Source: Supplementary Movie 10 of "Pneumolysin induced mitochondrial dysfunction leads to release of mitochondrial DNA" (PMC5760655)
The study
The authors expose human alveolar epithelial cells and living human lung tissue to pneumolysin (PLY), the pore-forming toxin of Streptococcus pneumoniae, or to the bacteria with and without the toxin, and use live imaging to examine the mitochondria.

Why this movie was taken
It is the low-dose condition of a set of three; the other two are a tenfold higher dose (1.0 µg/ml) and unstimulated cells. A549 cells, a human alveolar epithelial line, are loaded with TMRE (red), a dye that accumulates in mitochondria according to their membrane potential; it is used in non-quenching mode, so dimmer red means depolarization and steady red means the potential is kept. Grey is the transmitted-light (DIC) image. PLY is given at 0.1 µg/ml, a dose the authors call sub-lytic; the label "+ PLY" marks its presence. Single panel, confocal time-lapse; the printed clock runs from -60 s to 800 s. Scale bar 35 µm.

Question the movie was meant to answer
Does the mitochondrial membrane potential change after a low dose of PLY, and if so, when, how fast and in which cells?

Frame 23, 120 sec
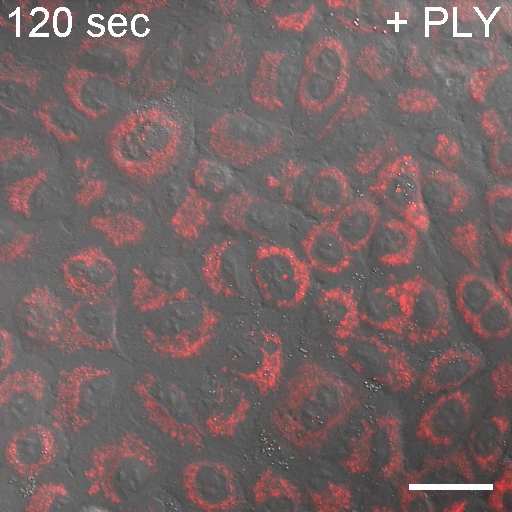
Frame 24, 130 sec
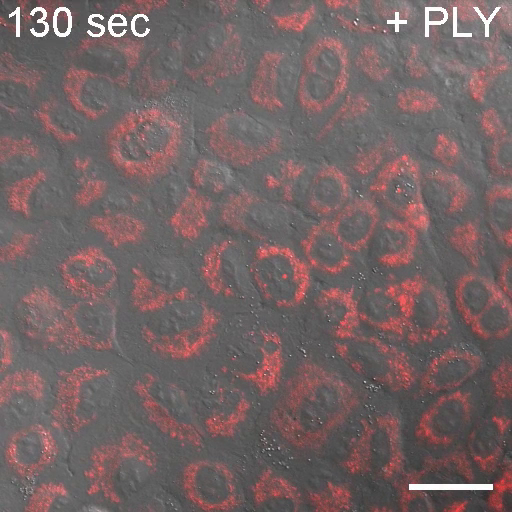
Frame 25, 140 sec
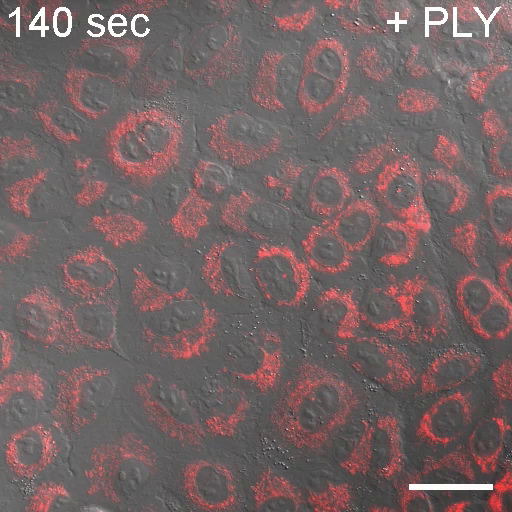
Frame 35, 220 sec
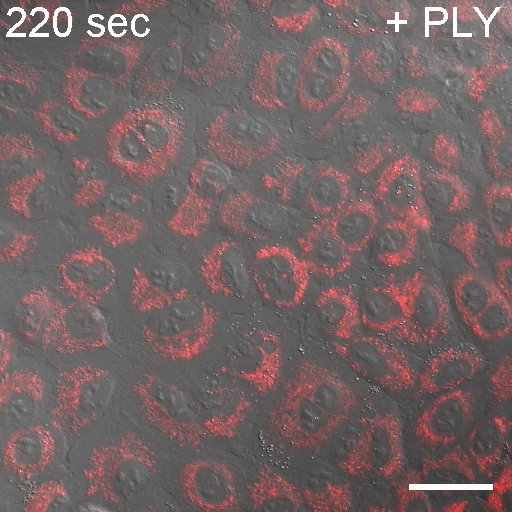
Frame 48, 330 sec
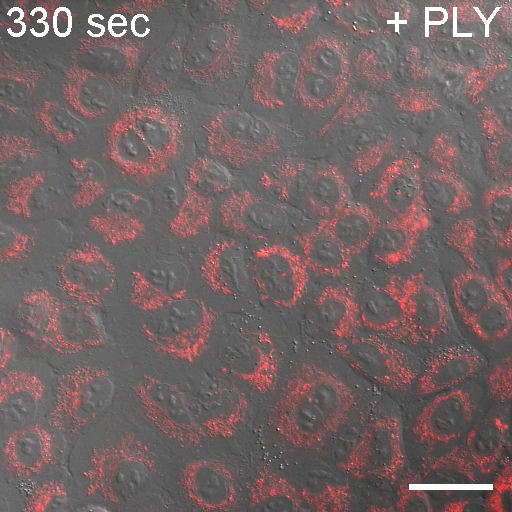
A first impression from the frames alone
Nuclei and nucleoli gain sharp DIC relief after toxin and keep it. Before toxin, nucleoli are faint in smooth nuclei. From about 120-140 s they stand out, and by 220-350 s many are compact bars or dots with crisp nuclear edges, a state that lasts to 800 s. A focus change contributes at 140 s, since refocusing at 0-10 s probably altered the plane, but it does not readily explain the later persistence through small focus wavering or the absence of such a change in the unstimulated movie. Pore-driven loss of potassium and gain of sodium, calcium and water could dilute the nucleoplasm or change chromatin and nucleolar packing (inference). This would be a nuclear response to sub-lytic toxin with mitochondria still energised, outside the question the movie was made for.

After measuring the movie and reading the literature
Nucleoli stand out minutes after bacterial pore toxin
In a film of lung cells given a low dose of the pneumococcal pore toxin, 24 of 26 measured nuclei showed clearer nucleoli in transmitted light within about two to four minutes and mostly kept them; one same-dose film repeated this, another did not, and why it happens was not tested.

Two tests that would settle this do not exist in the files, a z-stack and an injection of medium alone, and one same-dose repeat came out against. With that said, the first reader's observation is in the pixels.

In the low-dose pneumolysin movie, faint nucleoli become crisp and nuclear outlines appear, with the same bars and dots in the same arrangement in the seven cells cropped. Relief is unchanged at 10-110 s, 1.41 times baseline at 150-230 s and about 1.5 times to 800 s; 24 of 26 hand-placed nuclei rise by more than a quarter, against 0 of 23 in the unstimulated partner. Regions placed automatically from the pre-toxin image agree (1.29 against 1.05).

Focus matters. The field blurs at injection, wanders and snaps sharp at 140 s, and 13 of 26 onsets fall on that frame. Relief outside nuclei also rises, 1.17-fold. But in 24 of 26 nuclei the later median beats the best of frames 1-16, which contain good focus, blur and recovery. The step is largely optical; the lasting gain is probably not.

Of three other toxin movies, two repeat it. Movie 7, same dose, rises gradually after the calcium peak, in 10 of 18 nuclei, and partly fades. Movie 9, tenfold dose, doubles in hand-placed nuclei (14 of 17 above 1.25), but automatic regions there show no gain, and its first step coincides with injection, so dose dependence is only suggested. Movie 13, same dose with calcein and cobalt, shows nothing (2 of 19). Two unstimulated movies stay flat (0 of 39).

The cause is untested. Ion and water exchange through the pores may change the optical density of nucleoplasm and cytoplasm; thinning cytoplasm could unmask unchanged nucleoli; energy loss can raise nucleolar contrast or compact chromatin. TMRE is nearly intact when relief has risen, yet falls to 0.72 by the end, so 'still energised' holds only early.

The paper plots TMRE, calcium, calcein and caspase signals, and no nuclear DIC remark was found by keyword. Its Fig. 3A and Supplementary Fig. 2A incidentally show clearer nuclei at the high dose. The nearest paper opened describes pyknotic nuclei in permeabilised glia. What is left as new is an early time course in attached A549 cells, a modest new case of a familiar sign of membrane injury.

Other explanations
1. Focus or height change (about 10%). For: frame 25 is a refocus and carries 13 of 26 onsets; relief outside nuclei also rises (1.17x). Against: the gain is larger in nuclei, lasts 11 min, exceeds all of frames 1-16 in 24/26 nuclei, and in Movie 7 is gradual with no such step. The excursion may have sampled only one side of focus. A shape-driven form remains open: cells flatten or swell and the fixed plane cuts nuclei differently.

2. Thinning of overlying cytoplasm unmasking unchanged nucleoli (about 20%, may act jointly). For: cell borders fade and cells flatten, especially in Movie 9. Not tested; nothing decisive against.

3. ATP-depletion or Ca2+-driven chromatin compaction (about 15% as main cause). For: such effects are published. Against: TMRE is nearly unchanged when relief is already about 1.4x; gain does not track TMRE loss (rho -0.07, 88 regions, many off-nucleus). In Movie 9 the same test gives rho +0.35, p=0.001: relief is kept or gained more where TMRE is kept, also against this rival, though many regions are off-nucleus.

4. Injection or medium exchange (about 5%). For: no injected-vehicle control; unstimulated movies show no injection disturbance. Against: Movie 13 was shifted at injection without the change.

5. Codec/display (about 1%). Duplicate frames occur in unstimulated movies too, without the change.

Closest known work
Nearest: PMC3210454 (opened, passages): PLY on primary glia at 0.05-0.5 µg/ml, live imaging; permeabilised cells are round with a 'pyknotic rounded nucleus'. Same toxin and dose range; differs in cell type, end state, and no nucleolar DIC time course. Left as new: an early, label-free rise of nucleolar relief over minutes in attached A549 cells that still hold TMRE.

PMC6679011 (opened, passages): refractive-index tomography of HeLa nucleoli; index falls in hypotonic medium, and ATP depletion enlarges the nucleolus-nucleoplasm difference. Physics only, no toxin.

PMC3694102 (opened, passages): ATP depletion, divalent cations and polyamines compact chromatin in HeLa. Mechanism only, no toxin.

PMC6994697 (opened, passages): phase imaging of lytic death; no significant nuclear shrinkage; no early nucleolar change in passages read.

PMC3931818 (opened, passages): streptolysin O damage and repair; no comparable nuclear relief in passages read.

That injured or permeabilised cells show clearer nuclei in DIC/phase is general knowledge, not tested here.

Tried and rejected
Focus alone, codec and display were tested and not supported as sole causes.

Results against my reading:
- Movie 13, same dose: 0.96x, 2/19; its DIC is masked by strong overlay and it contains CoCl2, but the reason is unknown.
- Automatic regions in Movie 9: median 0.98 (IQR 0.64-1.85, p=0.07), because many lie off nuclei where relief falls; the 2.04x rests on 17 hand-placed nuclei, of which 2 never reach a sustained 1.2x and in only 11 the late 10th percentile beats frames 1-16.
- Movie 7: 8/18 nuclei do not pass 1.25x; the gain relative to the non-nuclear field shrinks to 1.11x by the end.
- Movie 10: non-nuclear relief rises 1.17x; half of the onsets fall on the refocus frame.
- Relief gain does not track TMRE loss in Movie 10 (rho -0.07); in Movie 9 it correlates positively with retained TMRE (rho 0.35).
- Brief or late single-nucleus rises also occur in controls: 3/23 and 2/16 pass the onset rule.

Hand-placed nuclei were chosen after seeing late frames, which favours visible nucleoli. Nuclear area was not measured. Movies 6, 12 and 14 were not opened.

